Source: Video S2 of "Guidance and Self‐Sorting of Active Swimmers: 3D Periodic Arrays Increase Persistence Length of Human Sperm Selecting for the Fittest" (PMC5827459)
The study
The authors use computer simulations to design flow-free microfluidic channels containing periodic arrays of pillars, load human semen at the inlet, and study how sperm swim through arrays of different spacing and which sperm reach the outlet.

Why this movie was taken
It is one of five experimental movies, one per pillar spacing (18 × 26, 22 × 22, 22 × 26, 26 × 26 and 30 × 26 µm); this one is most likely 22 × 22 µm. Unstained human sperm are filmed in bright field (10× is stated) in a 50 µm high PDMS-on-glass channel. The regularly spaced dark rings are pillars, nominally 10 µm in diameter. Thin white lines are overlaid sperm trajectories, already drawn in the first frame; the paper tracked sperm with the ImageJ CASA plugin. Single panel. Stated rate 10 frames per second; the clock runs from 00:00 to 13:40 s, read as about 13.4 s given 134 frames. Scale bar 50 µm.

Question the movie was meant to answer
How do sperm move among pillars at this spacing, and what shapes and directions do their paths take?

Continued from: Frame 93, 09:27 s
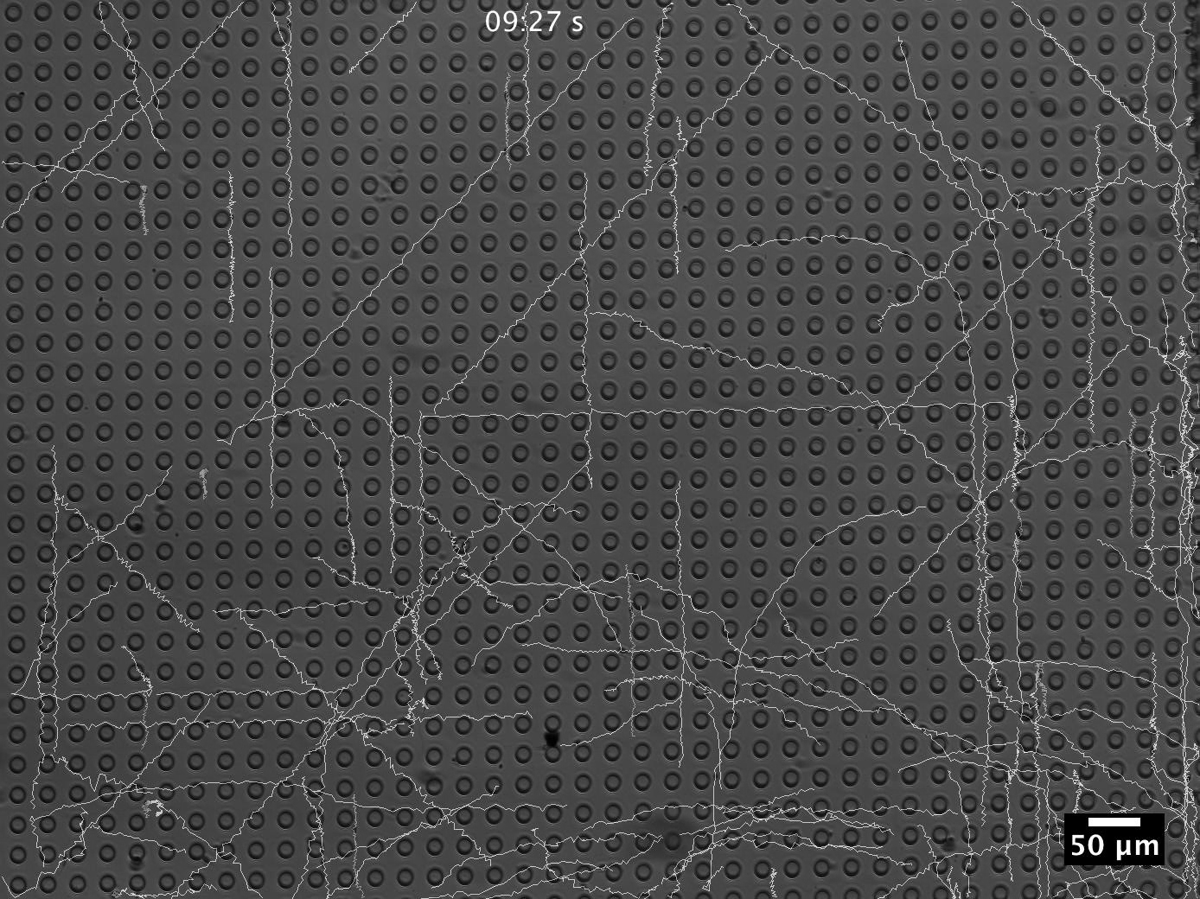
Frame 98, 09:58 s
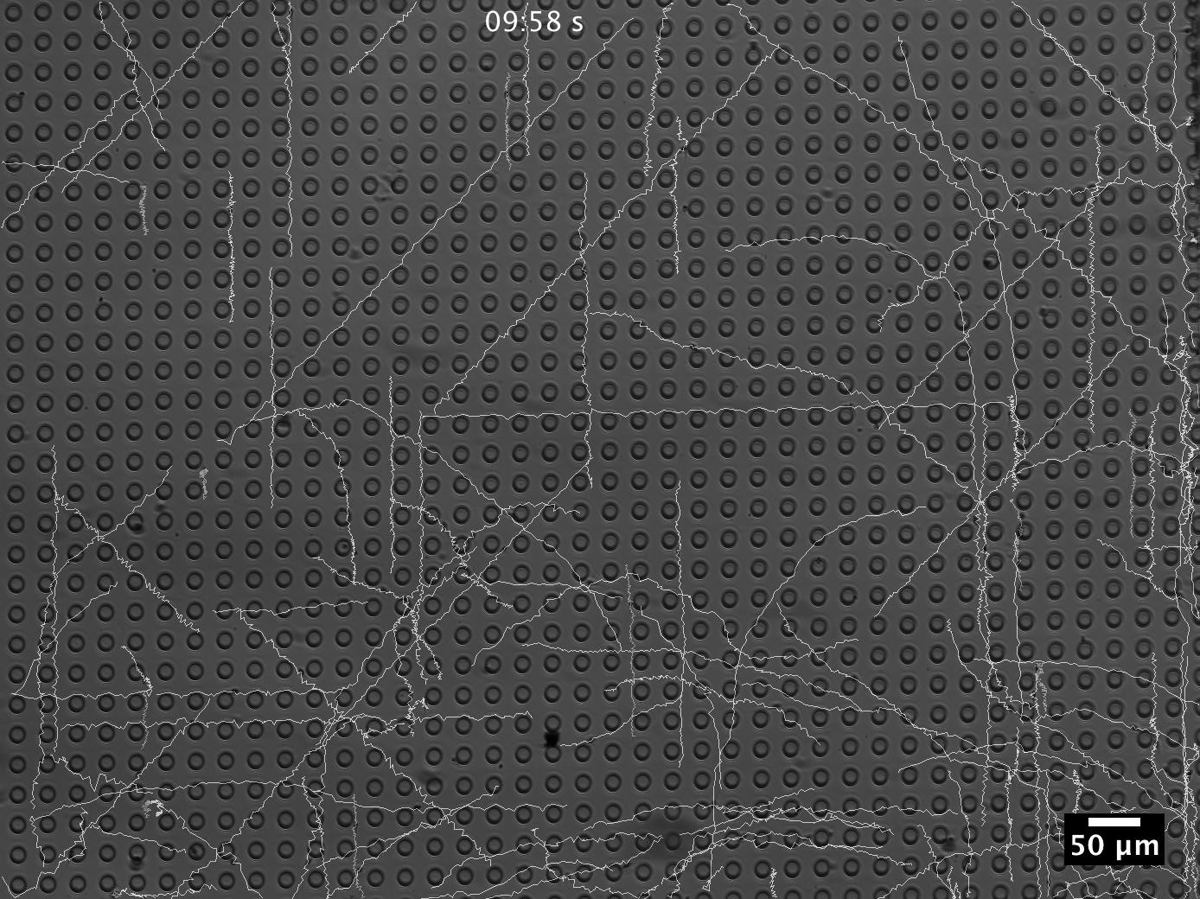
One long zigzagged column track is being written by more than one sperm. In this lane toward the crowded side, a faster cell advances about 14 µm in half a second, roughly 28 µm/s, and is now some 20 µm ahead of the slower cell it recently overtook. The slower one advances only about 3 µm, roughly 6 µm/s. Their tracks overlap, so the lane's roughly 290 µm of continuous line is a composite and cannot be read as one cell's progress.

The zigzag therefore still goes with slow progress: the slow cell packs many side-to-side head steps into a short distance, while the fast one draws a more open line through the same gaps. Both stay in the lane, so fast and slow cells can be held to the same route. The speed difference probably lies in the cells, in their beat or their height, since the pillars they pass are the same.

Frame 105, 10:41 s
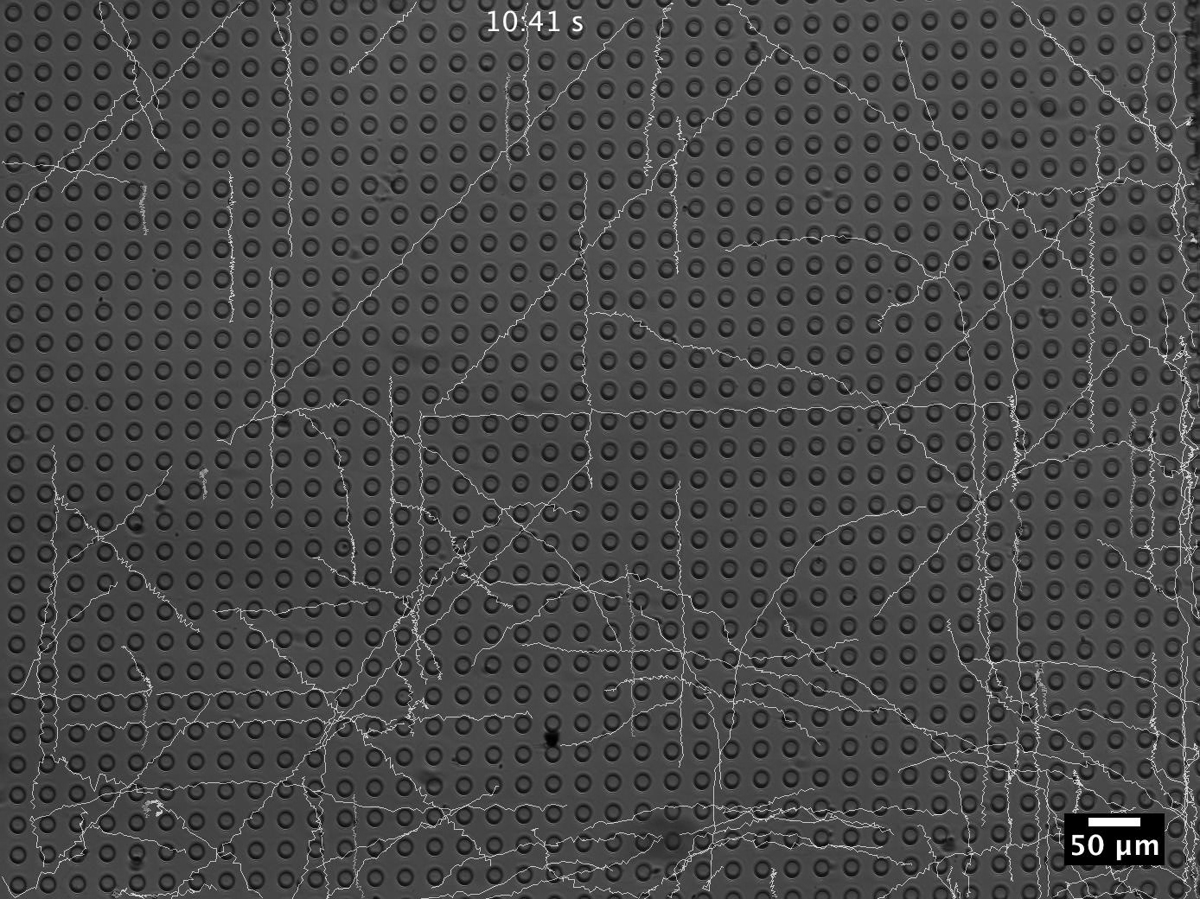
The compact tangles are made by live sperm that are held almost in place. Over these 0.7 s three such heads move only about 1 to 2 µm in net terms, yet each keeps shifting by 0.5 to 1 µm from side to side, while fixed debris scatters by less than 0.1 µm. Their tails are therefore probably still beating against something that holds the cell, perhaps a pillar or the glass. Weak swimmers lodged in a gap or cells of abnormal shape are possible; this view cannot separate them.

Most other sperm run straight or bend gently, which fits ordinary progressive swimming. In other work, capacitating human sperm can hyperactivate through calcium entry by CatSper channels, with deeper, asymmetric bends and sharp turns or thrashing; widespread hyperactivation is unlikely here. Meanwhile one curving cell passes within about 2 µm of a column swimmer. The column swimmer keeps its heading, and the other bends by nearly 30° toward the columns, which may be a collision or part of its arc.

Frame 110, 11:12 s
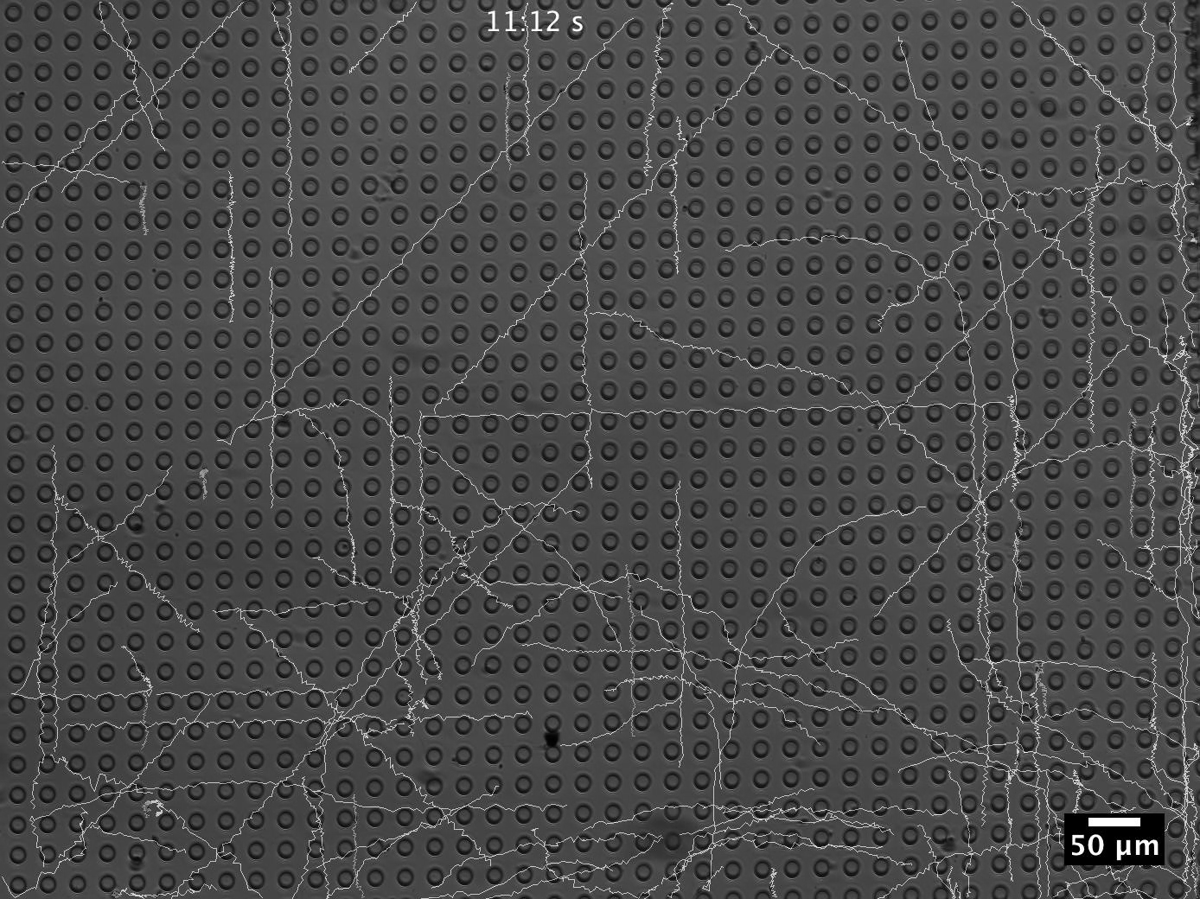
Sperm headings are shared to a striking degree. In this half second sixteen column swimmers in the open lattice move toward one end of the channel and only two toward the other, and about three quarters of all moving cells have a component that way. Rows, by contrast, are used in both directions. The simplest explanation is arrival: semen loaded at one end would fill the array with cells heading away from it, and slow ones could be present only if they had kept that heading.

A current carrying the cells is unlikely. Debris among the pillars stays fixed, although it may be stuck, and no slow heads drift back the other way. The few cells swimming against the majority are among the fastest, the reverse of what transport by flow would give. A weak current opposing the majority cannot be excluded, because in other work human sperm orient upstream even in gentle shear (PMC4031982). Either way, flagella propel these cells.

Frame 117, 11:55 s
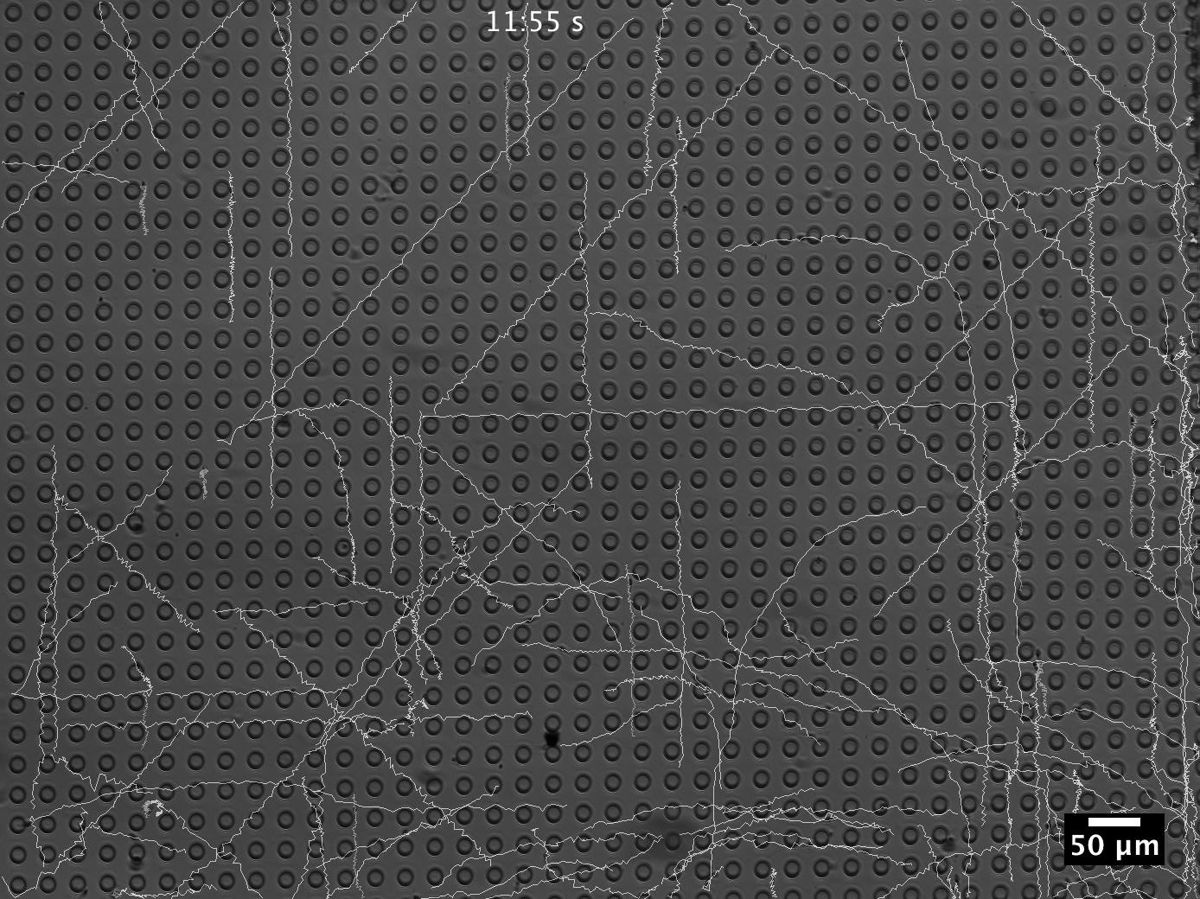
The isolated, zigzagged column track belongs to a truly slow sperm. Its head advances only about 5 µm in these 0.7 s, roughly 8 µm/s, and it has stayed visible and in its lane since the start, so the track is not short through loss of focus. Weak beating or drag near a pillar or surface could cause this; the frames do not separate them. It keeps a steady heading along the column, toward the same end as its neighbours.

Elsewhere two slow column swimmers draw level in one lane, their heads within about 2 µm, and lie side by side before one edges ahead. Neither leaves the lane. Another cell that had been climbing a column has by now curved out of it toward a diagonal, with its head crossing pillar outlines on the way. Leaving a lane thus goes with swimming over or under pillar ends, while cells held between pillars stay in line even when they crowd.

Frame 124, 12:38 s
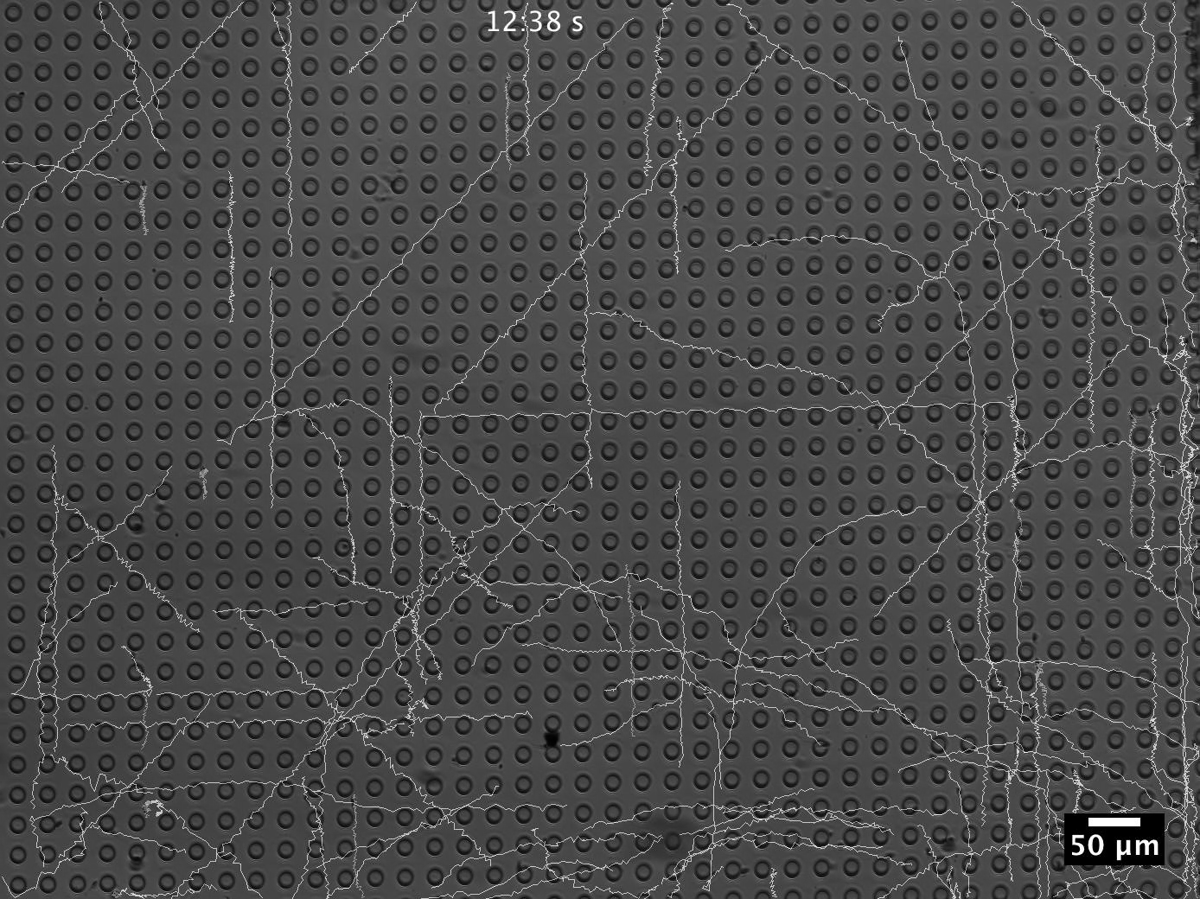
Sperm swim close enough for frequent encounters, but neighbours rarely redirect them. About 90 heads are in view at once, and away from the wall a cell's nearest neighbour lies typically about 37 µm away in projection, less than one sperm length. The 50 µm depth separates many of these pairs further.

Cells that have passed within a few micrometres so far have mostly kept their headings or lanes: a row and a column swimmer crossed, one column cell overtook another, and two cells passed head to head beside the wall. A curving cell did bend as it passed a column swimmer, so collisions may sometimes contribute. Most turns in the open lattice therefore probably come from pillars and each cell's own beat. Along the side wall, where cells crowd into one lane, encounters are more common. In other work, collisions between boundary-following human sperm can organize lanes of traffic at higher concentrations (PMC7299960).

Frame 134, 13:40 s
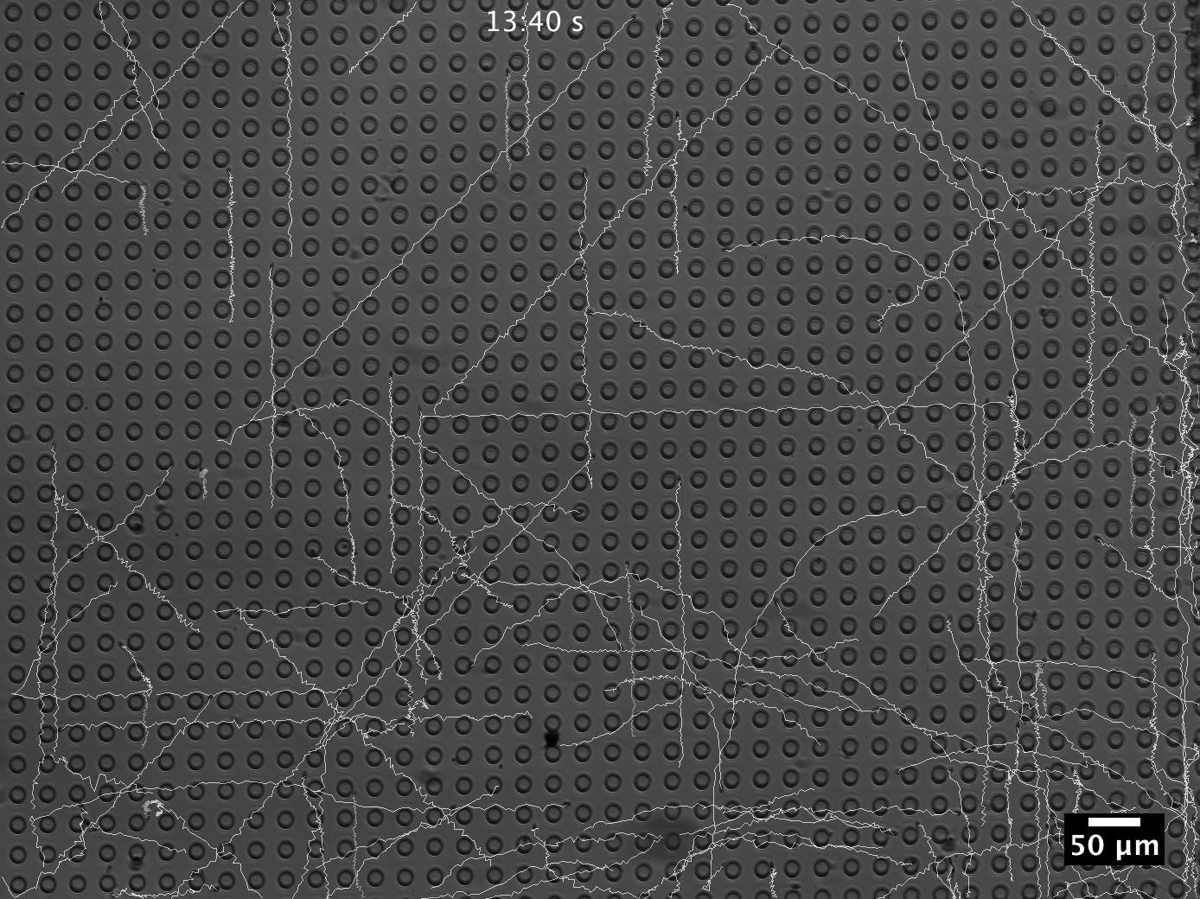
The long-row sperm reaches the end of its drawn path, and one cell proves to have made the whole run. It swims about 30 µm in this last second, completing roughly 440 µm along a single row in 13.3 s, about 33 µm/s. Another cell finishes a smooth arc at about 35 µm/s. The cells in the tangles remain in place, shifting by about 1 µm or less.

Taken as a whole, the movie favours guidance by pillars for cells swimming between them. Such cells hug pillar sides, align with rows, columns or diagonals, and bend by only about 9° per 100 µm. Others repeatedly carry their heads across pillar outlines; these bend by about 22° per 100 µm and are less aligned, probably because they swim past the pillar ends near the floor or roof. Column swimmers nearly all move toward one end of the channel, which probably reflects how they arrived. Without the inlet and outlet in view, the movie cannot show which sperm reach the outlet.

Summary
Human sperm propel themselves among the pillars by flagellar beating, and the pillars guide many of them closely. The drawn trajectories are fixed, but small dark heads, some with visible tails, move along them from 00:00 to 13:40 s. About 80 to 100 heads are in view at once, swimming at about 5 to 34 µm/s with a median near 18 µm/s. These values take the pillar period as its nominal 22 µm; the printed scale bar would make every length and speed about a third larger.

Heads favour a zone close to pillar sides, and about 63% of motion lies within 9° of a row, column or 45° diagonal, against 40% expected by chance. One sperm swam roughly 440 µm along a single row in 13.3 s, about 33 µm/s. Many column swimmers are slower, at about 13 µm/s, and nearly all move toward the same end of the channel. Others arc or run obliquely, often carrying their heads across pillar outlines, so they probably pass the pillar ends near the floor or roof. A few cells stay almost in place while their heads keep shifting, so they are probably held but still beating. Debris does not drift, which weakly supports self-propulsion.

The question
The movie answers much of it. Paths include long straight runs along rows, columns and both diagonals, broad arcs, oblique routes and a few tangles. Directions are not random: in the open lattice, 38 column tracks run toward one end of the channel and 2 toward the other, while row tracks run both ways in similar numbers. Arrival from the inlet probably explains this; a weak opposing current that turns sperm upstream cannot be excluded. Sperm cross, overtake and pass within a few micrometres, mostly without lasting turns.

The movie does not show the inlet, the outlet, swimming height or a pillar-free control, so it cannot show which cells reach the outlet or how much alignment the lattice adds. The nearly equal row and column periods fit the 22 × 22 µm array, but one spacing alone cannot establish a spacing effect.

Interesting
1. Sperm whose heads stay between pillars bend by about 9° per 100 µm, while those crossing pillar outlines bend by about 22° and align less with the lattice. Height may decide who is guided. I am confident in the difference, less in its cause. Imaging at several focal planes, with pillar height measured, would test it.

2. Tight zigzags mark slow cells. The head scatters sideways by about 0.9 µm in rows, columns and diagonals alike, so slow column swimmers simply pack more steps into each micrometre. I am fairly confident in this, but locating error contributes to the scatter. High-speed imaging would show whether these cells beat weakly or meet more drag.

3. Nearly all column swimmers share one heading, and the few going the other way are fast. This is clear in the tracks. Filming the same array with tracer beads, and with the inlet in view, would separate arrival from a response to weak flow.

